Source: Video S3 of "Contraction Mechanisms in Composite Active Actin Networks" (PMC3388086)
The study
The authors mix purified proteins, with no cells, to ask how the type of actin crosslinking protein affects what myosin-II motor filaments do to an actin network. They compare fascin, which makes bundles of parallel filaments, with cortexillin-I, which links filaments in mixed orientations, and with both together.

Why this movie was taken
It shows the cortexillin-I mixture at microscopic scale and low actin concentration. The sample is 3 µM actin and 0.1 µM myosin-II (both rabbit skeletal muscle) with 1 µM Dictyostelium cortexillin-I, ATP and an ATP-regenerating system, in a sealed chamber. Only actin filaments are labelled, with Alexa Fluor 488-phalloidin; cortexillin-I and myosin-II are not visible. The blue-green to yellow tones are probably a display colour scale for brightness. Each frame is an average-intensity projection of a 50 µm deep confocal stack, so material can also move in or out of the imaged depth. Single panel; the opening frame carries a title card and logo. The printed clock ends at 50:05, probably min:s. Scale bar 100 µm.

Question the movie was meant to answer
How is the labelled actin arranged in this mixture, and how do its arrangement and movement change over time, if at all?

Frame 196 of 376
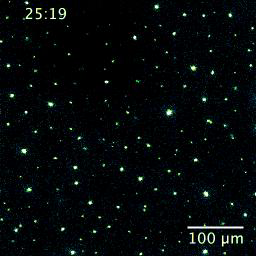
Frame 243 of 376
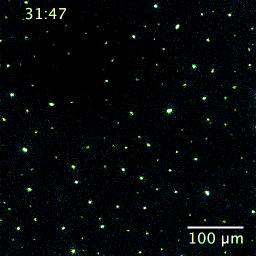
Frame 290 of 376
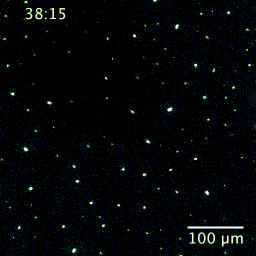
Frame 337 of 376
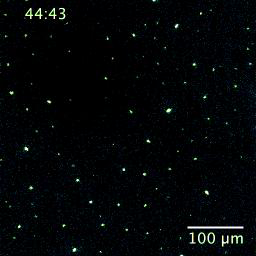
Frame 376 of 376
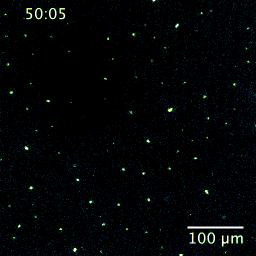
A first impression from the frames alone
Clusters jump and then recoil, as if held by an elastic anchor. Seen: one cluster jumped about 14 µm in 16 s with no visible partner, then returned about 8 µm. The largest cluster jumped about 7 µm and moved partway back. At the same stage typical clusters wander less than 1 µm in three minutes. Inference: something pulled each cluster, then released, and a second elastic element drew it back. That implies stored elastic energy in unseen material, which simple sticking to the glass would not provide. The recoil distance is several cluster diameters, so the spring would be long and soft, perhaps a residual actin mesh or a second tether.

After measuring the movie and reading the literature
Actin clusters jump fast, then creep back
In a mixture of purified actin, a crosslinker and myosin motors, 18 of 28 late jumps by stalled actin clumps were fast outward moves of several micrometres followed by a slower partial return along the same line, as if unseen links still held the clumps; the links themselves were not seen or tested.

What could not be tested comes first. The sample is seen through actin label alone, so no link, motor or force is visible, and the two other confocal movies could not be tracked for this. Everything below comes from one sample.

Late in the movie most actin clusters look finished, drifting under 1 µm in three minutes. The reader saw two dart away and come partly back. Both are real. The largest stood still, moved about 7 µm within one frame, and regained about half its 7.5 µm peak over the next 100 s along the same line. A small one moved 13.5 µm in two frames and had come back 7.5 µm when the file ended. The other clusters stayed put, excluding stage movement and flow.

They are not alone. A blind search found 28 acceptable late jumps, and 18 recoiled by more than a fifth. Ten did not, and four of those moved on. The same search run backwards in time found no recoil in 21, and a noise model predicts about 5%. The motion is fast out and slow back. Before frame 180 the asymmetry is weaker, 18 of 50 against 8 of 43. The return has no single well-fixed time constant.

What pulls is mostly unknown. In one pair, two clusters 20 µm apart rushed together and separated again without fusing. That is what a contraction of a shared link followed by release would look like, but it is one case. New signal ahead of the jumper appeared in only 4 of 18 recoiling jumps, the largest cluster's among them, against 1 of 18 in controls. An apparent attraction of neighbours rests on that pair and one probable fusion, and no response was seen beyond 30 µm.

A transient motor pull against hidden viscoelastic links is the best explanation, at about 55%. The authors' micrographs show filament arms, though at 5 min. Active pull-back by opposing motors is a serious rival, at about 25%. A long soft spring in water is unlikely: it would let a cluster jitter about 1 µm per frame, against under 0.3 µm seen (radius assumed).

The source paper reports stop-and-go motion, arms and a background network, but no recoil. The nearest paper opened shows asters retracting after laser cutting, over 22 and 50 s, and mentions reversible plucking. What is left as new is the spontaneous jump-and-return of aged, apparently isolated cortexillin-I clusters: a new case of a known kind.

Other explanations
1. Active pull-back by opposing myosin (tug of war), not passive recoil: about 25%. For: motors present, ATP regenerated. Against: the median return starts at once and decelerates. Kinematics alone cannot exclude it; motor inhibition would.
2. Shape relaxation after swallowing a small object: about 8% as main cause, likely contributes at frames 189, 241 and 316 (brightness x1.16, x1.45, x1.45). Against: recoil does not correlate with brightness gain (r=0.02), 20 of 30 events changed by <20%, and the end cluster and the pair move as whole spots.
3. Rocking or rolling on a patch stuck to glass: about 7%. For: the largest cluster's return is shorter than its own width. Against: casein was added and the end cluster returned about 2 widths. Distance to the glass is not visible.
4. Drift, flow, noise or mistracking: about 3% for the main events. Neighbours still; noise null and time reversal fail to reproduce it. Individual events in the count may still be wrong.
5. Slow loading and fast snap-back: not supported, 0 of 21.

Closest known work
Nearest: PMC9669029 (opened, relevant passages). After laser cutting of bundles joining actomyosin asters, asters retract with Kelvin-Voigt times of 22±10 and 50±25 s; it also cites earlier reports of local, reversible F-actin 'plucking'. Same: tension in links between clusters, motion over tens of seconds. Differs: laser-cut mDia1 networks with visible bundles.
Left as new: spontaneous, time-asymmetric jump-and-return of compact clusters in an aged cortexillin-I sample, 18 of 28 late jumps, without visible links.
- PMC3162599 (opened by keyword): actin/fascin/myosin run-and-stall, synchronised pulses, weak far-reaching connectivity; no return motion in the passages seen.
- PMC3388086 (source, opened): stop and go, arms; no recoil.
- PMC6251913 (opened by keyword): bends released after contraction in simulation.
- PMC7846802 (opened by keyword): intra-bundle contraction; no recoil found.
Nine searches made; closed-access papers, including the originals for plucking, were not read.

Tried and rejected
- Mislinked jump-and-return at (213,70), frames 347-350: a fading spot, rejected.
- Drift and shared flow: rejected.
- Partner-driven jumps as the general rule: 4 of 18 with new signal ahead, not supported as general.
- General neighbour attraction: dominated by one pair and one probable fusion.
- Jumps aimed at the nearest neighbour: mean cosine 0.28, 9 of 30 >0.8, weak.
- Recoil tied to brightness gain: r=0.02.
- Single recoil time constant: bootstrap 18-288 s.
- S7 and S5 as comparisons: tracker not valid.

